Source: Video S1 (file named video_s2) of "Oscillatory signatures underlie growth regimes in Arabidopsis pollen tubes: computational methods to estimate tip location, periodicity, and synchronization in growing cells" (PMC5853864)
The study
The authors build an R pipeline that finds the tip of a growing cell in kymographs and analyses time series of growth rate, cytosolic calcium and extracellular H+ flux. They apply it to Arabidopsis thaliana (Col-0) pollen tubes grown in vitro.

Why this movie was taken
It is the long single-channel recording used to compare tip-tracking methods, and H+ flux at the tip was measured on the same cell with a vibrating probe. The tube expresses the calcium probe YC3.6 (LAT52 promoter). Only YFP emission is shown, in false colour with no stated scale; with one channel, focus changes and photobleaching also affect brightness. The green line is the MetaMorph tip track over the whole movie, drawn in advance; the cross and red "1" are probably tracking marks. Widefield, single panel, 352 frames. The paper gives a 4 s time step (probably one frame each); no clock or scale bar.

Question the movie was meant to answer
How do tip position, growth rate and the fluorescence signal at the tip change over time?

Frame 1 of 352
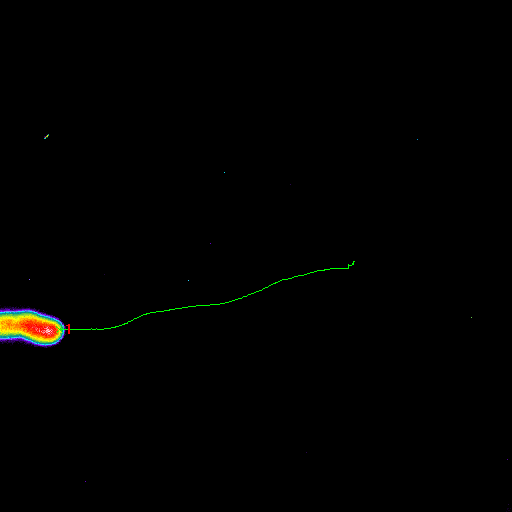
A pollen tube is a single cell that elongates only at its dome-shaped apex, the route by which pollen normally delivers sperm cells to an ovule; here it grows in vitro. From work on other pollen tubes, actin-guided vesicles bring membrane and pectin to the apex, turgor stretches the soft new wall there, and the flanks stiffen into a cylinder. Calcium entering at the tip builds a steep cytosolic gradient that helps regulate actin and secretion, while protons enter near the tip and are pumped out along the shank by H+-ATPases. The experiment asks how growth, calcium and tip H+ flux vary together.

This cell has an intact, rounded apex and a strongly polarised YFP signal, highest just behind the tip and weaker back along the shank. Calcium binding to YC3.6 raises YFP emission through FRET, so a tip-high calcium gradient fits, but without CFP, dense vacuole-poor cytoplasm or a thicker, better-focused region could give the same pattern. The gentle bend behind the apex probably records an earlier change of growth direction, fixed in the wall. One frame cannot show growth, but the pre-drawn track indicates that the tip will travel far and change course.

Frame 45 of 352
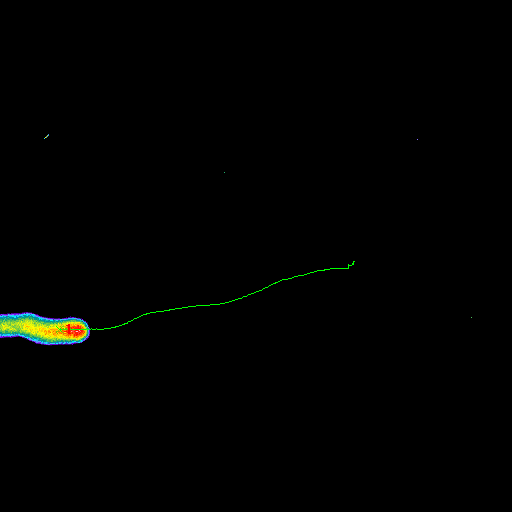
The pollen tube is elongating by adding wall at its apex, and it already does so in pulses. The tip advances by about three quarters of a tube diameter over about 3 min (at 4 s per frame), with growth spurts 48–64 s apart and near-pauses between them at roughly a quarter of the peak rate. Lily tubes pulse at a similar 39 ± 18 s (PMC6092427). The older bend stays in place behind the tip, so the shank wall is already set and only the dome yields to turgor. The tip has also turned slightly and laid down a nearly straight segment, so the zone of secretion and wall yielding has probably shifted a little across the dome.

The brightest YFP region travels with the apex and shortens as the shank dims more than the tip. A calcium gradient maintained by influx at the moving tip would fit, as would dense apical cytoplasm moving forward while vacuole fills in behind. The overall dimming may be photobleaching or focus drift, and the display seems rescaled to each frame's brightest point, so it does not show that calcium fell; the slimmer-looking shank probably reflects its fainter edges.

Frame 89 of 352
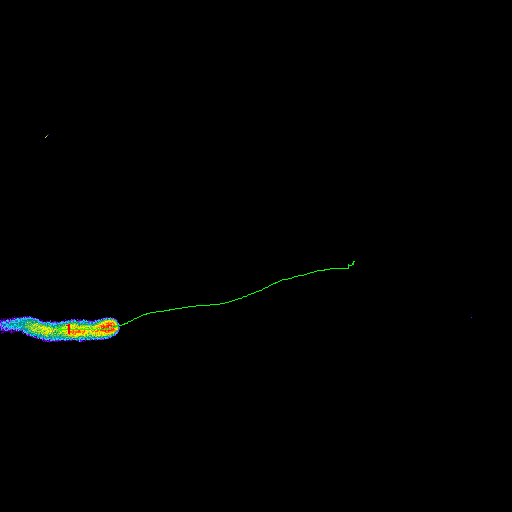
The pollen tube keeps extending in pulses, and late in the interval it steers. The tip advances a little more than one tube diameter in about 3 min, about a quarter faster than before; spurts come every 40–52 s and run roughly twice as fast as the slow phases, so the near-pauses have become shallower. Growth is first almost straight; then the dome tilts to one side, starting a new bend while the older one stays fixed. Wall delivery or yielding has probably shifted toward that flank of the dome, since a set shank cannot swing the tip round.

The brightest YFP zone first draws out along the axis behind the apex, then by the turn becomes concentrated in the tilted dome. In other pollen tubes, the calcium gradient shifts toward the new growth side and helps redirect secretion, so a calcium role fits. The turn would also carry the dense apical cytoplasm to the same place, and the order of cause is not resolved here. The older shank dims further, but fixed background points dim with it, so part of this fading comes from display scaling; vacuole filling, bleaching or focus drift could add to it.

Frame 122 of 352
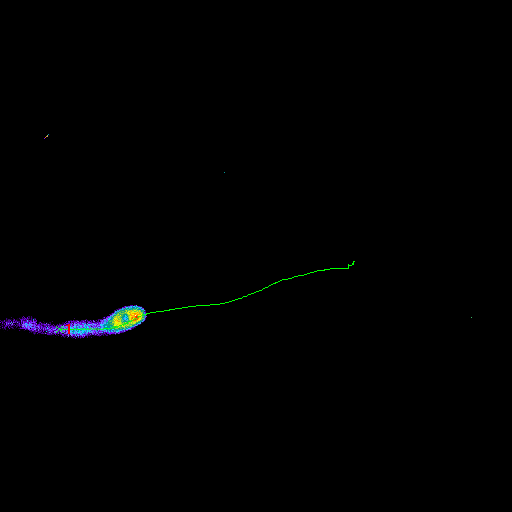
The pollen tube completes its turn by building a new growth axis from one flank of its dome. Advance falls to a near-pause while the apex becomes lopsided and almost pointed on that side; a rounded dome then grows out obliquely, on average about one and a half times faster. Because this cell already alternates slow and fast phases about every 50 s, the pause may be an ordinary slow phase and not part of the turn; what is new is the side on which wall gives way. This strengthens the earlier idea that secretion and wall yielding shifted toward that flank. In Arabidopsis tubes, guided turning is thought to work through tip exocytosis and ROP1 signalling (PMC5698331).

YFP signal first concentrates toward the turning flank. The new dome then emerges with a dim front, the peak lying just behind, and over about 25 s its front becomes as bright as that older peak, around a dim spot. The spot stays roughly in place while the tip grows past it, perhaps a vacuole or organelle cluster excluding the cytosolic probe. Late entry of cytoplasm into the new dome fits, and a local calcium dip and recovery could contribute. The display is rescaled as this happens, so only the change in pattern is secure, and the bulbous tip is probably exaggerated by the shank falling below the display floor.

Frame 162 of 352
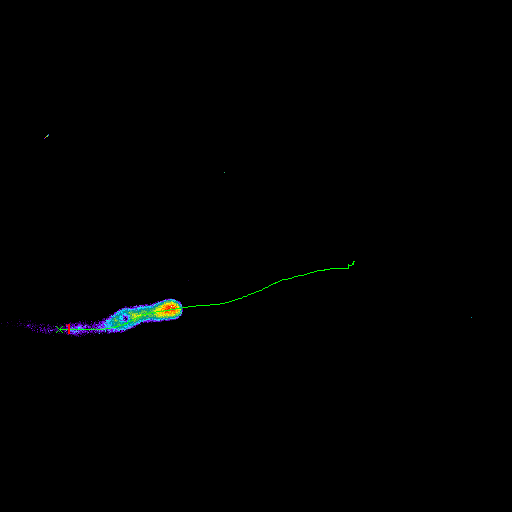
The pollen tube keeps extending, gaining a little under two tube diameters in about 160 s, and in regular pulses: spurts recur about every 50 s and run roughly three times as fast as the slow phases between them. In other pollen tubes, growth oscillates as secretion and wall stiffening fall in and out of step, and that probably applies here; lily tubes pulse with a similar period of 39 ± 18 s (PMC6092427). The dome first narrows and bends partly back from its oblique course, then becomes broad and rounded ahead of a slimmer neck. This fits varying wall yield at the apex, while the earlier bend stays fixed.

The YFP peak stretches into an axial streak behind the apex, then shortens into the dome as the neck dims. A tip-focused calcium rise or dense apical cytoplasm advancing could each do this. The dim spot stays at the old bend, now well behind the tip, which favours an anchored or trapped probe-excluding body over a travelling calcium dip.

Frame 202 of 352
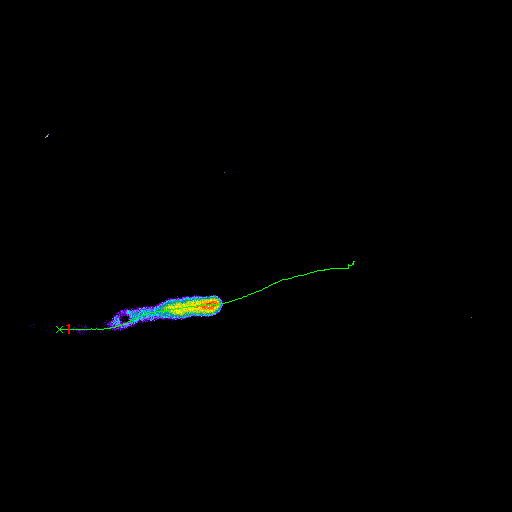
The pollen tube has settled into steadier, nearly straight elongation, turning the swollen dome of the last interval into a new stretch of shank. The tip gains about two tube diameters in 160 s. Growth still pulses about every 36–48 s, but the slow phases are shallower, so fast and slow growth differ only by about one and a half to twofold. The shoulder where the narrow neck widens stays put while the apex moves on, so the neck is probably a real width change fixed in the wall as growth sped up and slowed, and not only an effect of dimming as I suggested earlier. The dome also tapers, then becomes blunt and slightly narrower, consistent with a smaller yielding zone.

The YFP-rich zone lengthens from a compact cap into an axial streak, then its peak moves back toward the apex. Dense cytoplasm filling the new segment could explain the streak and a tip calcium rise the later peak, but YFP alone cannot decide. The dim body at the bend is still anchored and looks larger and darker; a vacuole is plausible, though the surrounding shank is also fading.

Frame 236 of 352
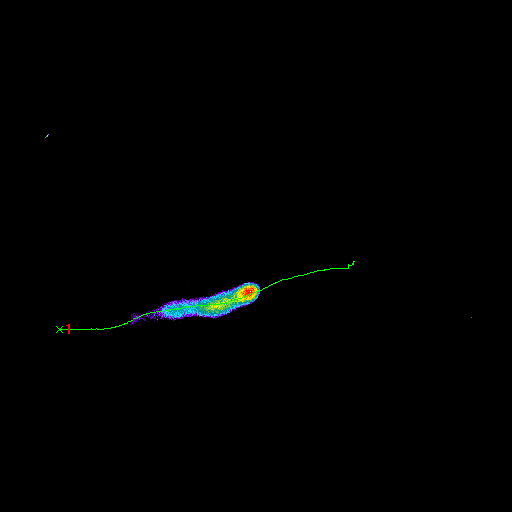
The pollen tube turns again, this time back toward the oblique side it took in its second turn. The dome first broadens and tilts, and the tip advances in two ordinary pulses along the new axis while the dome narrows. Growth then almost stalls for nearly 30 s, and the interval ends as the tip lurches forward in a single 4 s step, the start of a stronger burst than any before; overall it gains about two tube diameters in roughly 135 s. The turn was therefore under way before the stall, so slow growth is not needed for steering. A stall followed by a burst fits wall that resists turgor until it softens or new material arrives. The shoulder stays fixed, and a second swelling is left at the new bend, so the cell is probably recording its changing apical width in the wall.

The YFP peak gathers in the tilted dome, draws out into a streak along the new axis, then contracts to a compact cap at the apex during the final lurch. A refocused calcium gradient fits, but so does redistribution of dense cytoplasm. The shank around the dim body has faded until its outline is lost, so its earlier apparent enlargement is weak evidence for a growing vacuole.

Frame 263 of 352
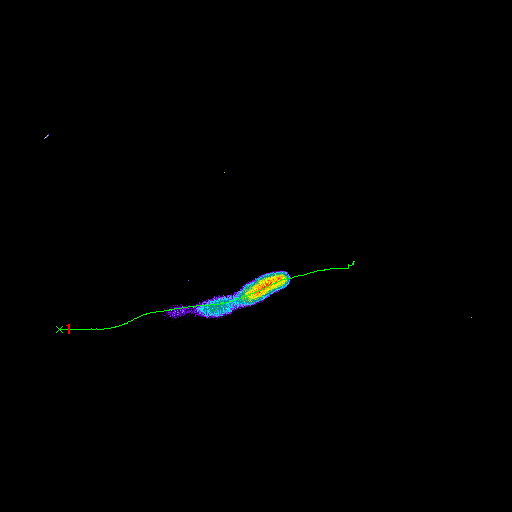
The pollen tube extends the segment it began at its last turn, then starts to bend partly back toward its earlier, less oblique course. The tip gains about one and a half tube diameters in 108 s. The burst that ended the last interval runs on for a few seconds, then two clear pulses follow about 44 s apart, each roughly three times as fast as the slow phases around it, so the oscillation is deeper than on the straight run. The dome stays broad at first, then narrows and tilts to one flank, probably as the yielding zone shrinks and shifts. The second swelling and the waist ahead of it stay put, supporting the idea that width changes become fixed in the wall.

The YFP-rich zone lengthens from a compact cap into a streak filling the new segment, as expected if dense cytoplasm occupies it. Its peak dims midway, recovers, then dims again at the end; calcium may be fluctuating, but focus could also vary. The swelling behind fades, which bleaching, focus or vacuole filling could explain.

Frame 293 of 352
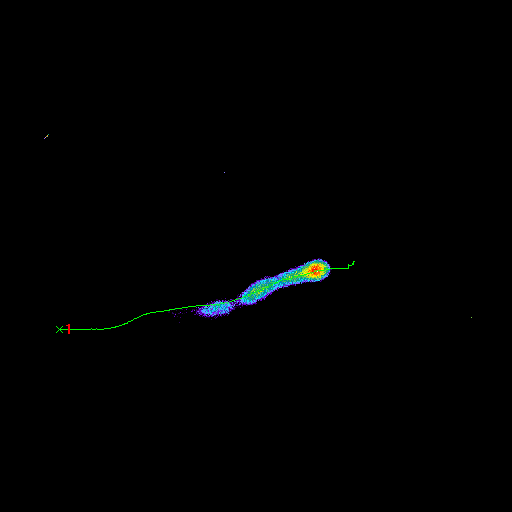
The pollen tube completes its bend back toward the less oblique course, growing in stronger pulses than before. The tip gains about two tube diameters in 120 s. Three spurts come 48 s apart, with slow phases three to five times slower between them; the middle one is the fastest of the movie so far, and the last is weaker. During the slow phase after the fastest spurt, about 25 s long, the narrow dome starts to swell, and by the last spurt it is a broad, round apex ahead of a slim new neck. The older swellings stay fixed, so this is probably another width change being written into the wall, with yielding spread across more of the dome when forward growth slows.

YFP dims slightly after the first spurt, then along the whole tube during the fastest one, staying low for about 20 s. It then recovers strongly only in the dome, leaving the shank weak. Uniform bleaching or lamp fluctuation cannot explain that local recovery. A delayed calcium rise could, since calcium follows growth pulses in lily tubes (PMC5371762), as could dense cytoplasm gathering in a thicker, better-focused apex. The apex is also thinnest during the fastest spurt, which lowers widefield signal by itself, so YFP alone cannot settle the order.

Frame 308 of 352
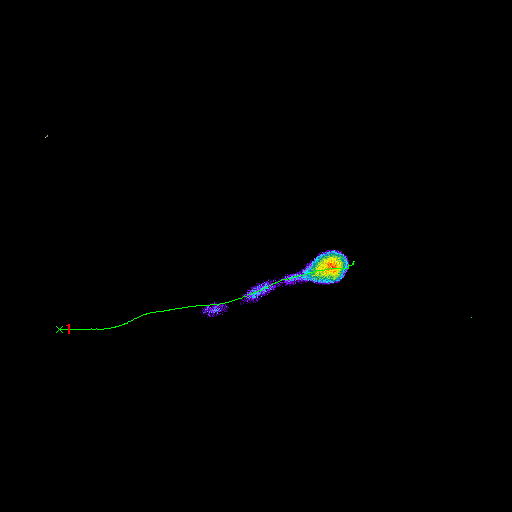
The pollen tube is losing polarised growth and beginning to balloon at its apex. The end of one growth pulse is followed by roughly 25 s of slow growth, during which the dome widens. A further pulse then arrives on time, about 48 s after the last and about as fast, but the dome keeps widening to about one and a half times its starting width, more on one flank, so slowed advance alone does not explain the swelling, as I suggested last time. The growth oscillator is apparently still running while the yielding zone spreads. Turgor is probably stretching soft wall over much more of the dome, as if secretion has spread or the flanks are not stiffening. In Arabidopsis pollen tubes, overactive ROP signalling gives similar swelling (PMC5942846). The short track still ahead suggests that tracked advance is nearly over, though not why.

YFP stays high in the dome but spreads, while its front becomes relatively dim and the shank fades. A less focused calcium rise fits, but so does cytoplasm collecting in a thicker apex, which adds widefield signal by itself. Fixed background points fade too, so part of the shank's loss reflects the display scaling to the brightening bulb.

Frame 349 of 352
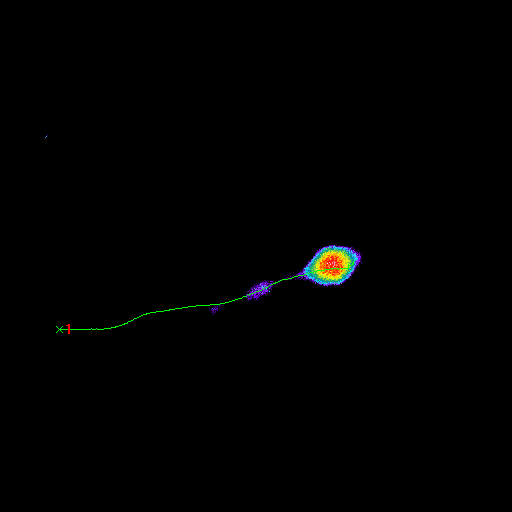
The pollen tube has nearly stopped elongating and turned its apex into a bulb. Regular growth pulses are lost within the first seconds of the interval, and the tip then creeps forward only about a third of the bulb's width in 164 s, about six times slower than before. Most of the widening is over after roughly the first 80 s, so the flank walls have probably stiffened or turgor has eased. From about 90 s the front flank pushes out a small, dim nose, giving the bulb a lemon shape. As in the earlier turns, this may be wall yielding refocused on one flank, an attempt to restart polar growth; a locally weak wall is also possible. The bulb keeps its outline and signal, so there is no sign of bursting.

YFP in the bulb rises and stays high, but its peak sits at the bulb's centre and does not follow the nose. That fits pooled cytoplasm in the thickest part of the cell better than a sharp tip-focused calcium gradient, though raised calcium throughout the bulb remains possible. The neck and shank fade further, but fixed background points vanish as well, so the shank is largely pushed below the display floor by the brighter bulb; bleaching, focus or withdrawn cytoplasm may add to this.

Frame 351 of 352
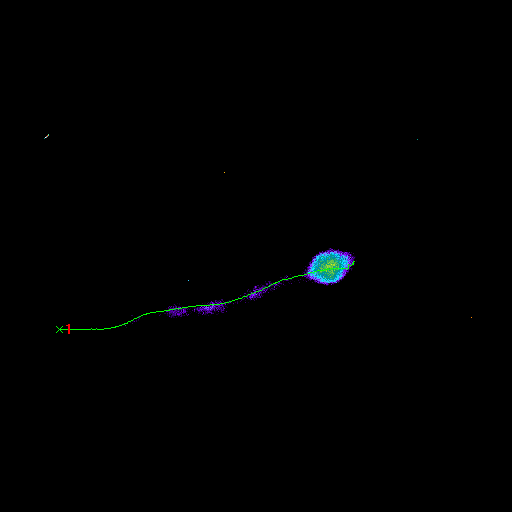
The pollen tube's bulb abruptly draws back and then loses YFP signal, ending its attempt to regrow from the nose. Within about 4 s the front retreats by roughly a tenth of the bulb's width, nose included, while its brightness pattern holds and the neck brightens. In the next 4 s the bulb dims sharply and becomes smaller still, and the neck fades again.

The retreat comes before the dimming, so it is not just a fainter edge: cytoplasm is probably pulled or pushed back from the apex into the neck, or the wall recoils as turgor drops. A leak at the soft nose could do either. My earlier statement that there was no sign of bursting now needs caution, although no expelled plume is visible. Falling apical calcium could add to the dimming but would not move the outline. Faint signal also reappears in much older shank, up to about three bulb lengths back. Fixed background points return in the same frames, so this is at least partly old shank uncovered as the display rescales to a dimmer bulb, and it does not by itself show signal spreading rearward. The neck fades despite that rescaling, so its loss is real; a uniform lamp change cannot explain this pattern, but a focus shift could contribute.

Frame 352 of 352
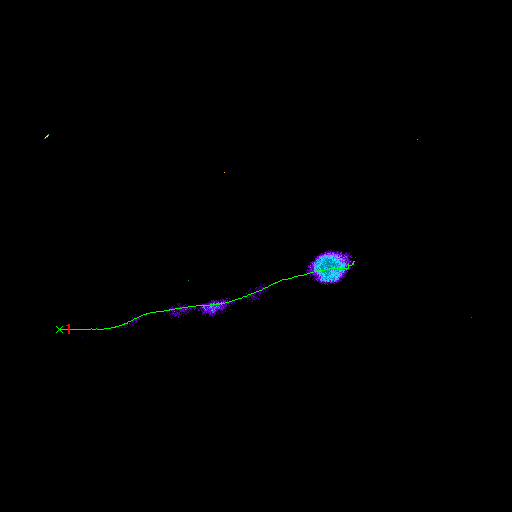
The pollen tube's apex keeps losing YFP signal and shrinking without regrowing. Over about 4 s the bulb's bright centre fades to a flatter, lower level, and its outline shrinks further even when judged against its own brightness, with the nose all but gone. This supports the last interval's reading that cytoplasm is withdrawing from the bulb's wall or the bulb is deflating, and weakens dimming as the whole cause.

The shank nearest the bulb loses about half its signal, while an older swelling about three bulb lengths back roughly doubles and a fainter patch further back barely changes. Display scaling is nearly the same as in the preceding frame, so this last shift looks real, unlike much of the earlier reappearance of old shank. It could be a pulse of displaced cytoplasm or a calcium rise reaching that swelling, where a thicker cell holds more probe, but one 4 s step in faint signal is thin evidence for a travelling wave. A burst should draw cytoplasm forward, although calcium entering through a leak could still spread backward. YFP alone cannot separate these, focus drift remains possible, and the movie ends before showing whether the cell recovers or dies.

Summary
A pollen tube elongates by adding soft wall at its apex, where turgor stretches it; the flanks then stiffen. Times assume 4 s per frame. Over about 20.5 min (frames 1–308), this cell's apex advanced roughly nine starting tube diameters, its average speed rising about two and a half times. Growth came in regular pulses, about every 50–55 s at first and 45 s later, with the strongest bursts near frames 236 and 281. The cell turned at about 6–8 min, near 15 min and again at 17–19 min; slow and fast phases alternated on straight runs too, so pauses were not special to turning. Bends and swellings stayed in place, so the wall had set behind the tip.

From about 19.5 min, the dome widened into a bulb, probably because yielding was no longer confined to the apex. Pulses stopped after one at about 20.3 min and advance nearly ceased, apart from a small nose on the front flank. In the last 12 s or so, the bulb's front drew back, then the bulb lost YFP and shrank. YFP stayed apical through most of the growth, but calcium cannot be separated from cytoplasm, cell thickness, focus or bleaching. The display also appears rescaled to each frame's brightest point, so much of the shank's fading and late return cannot be read as cell behaviour.

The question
Largely for position and growth, only weakly for calcium. The apex advances and turns (frames 1–308), almost stops (308–349), then retreats (349–352). Growth rate rises on average and oscillates throughout, with slow phases often two to five times slower than the peaks, then falls about sixfold. Without a scale bar there is no absolute speed.

YFP stays concentrated near the moving apex, with its peak lengthening, contracting and shifting toward turning flanks. It dims along the tube in the fastest spurt, recovers in the widening dome (281–293), and collapses at the end (349–352). No consistent phase between apical YFP and growth stands out over the many cycles, so whether calcium leads or follows is unresolved, and H+ flux is not shown.

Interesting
First, the bulb's front retreats within about 4 s, before its signal collapses (349–352). I am fairly sure of the retreat, but not whether cytoplasm left the wall or the wall recoiled through lost turgor. Signal moving rearward is less certain: old shank reappears together with fixed background points, and only the last step (351–352) looks like a real shift. Fast YFP/CFP ratio imaging at fixed display scale, with a volume marker and a wall stain, could separate these; membrane-impermeant dye would test for a leak.

Second, the apex balloons while growth still pulses (293–308), then nearly stops and pushes out a small off-axis nose (from about 331). The cell may have lost polarity before its oscillation, then tried to re-establish it. I am sure of the shape change, but only moderately of this reading. Imaging active ROP, apical actin and pectin methyl-esterification would show whether a new growth site formed; the nearby vibrating probe should be tested as a trigger by comparing tubes without it.

Third, the advance per pulse roughly doubles while the period shortens only a little (1–308). In lily tubes the distance per cycle is steadier than the period (PMC6092427), so this cell may be timed differently. I am fairly sure of the measurement, but one cell is not a rule. Tracking many tubes as growth is sped up or slowed would show whether time or distance sets the cycle.

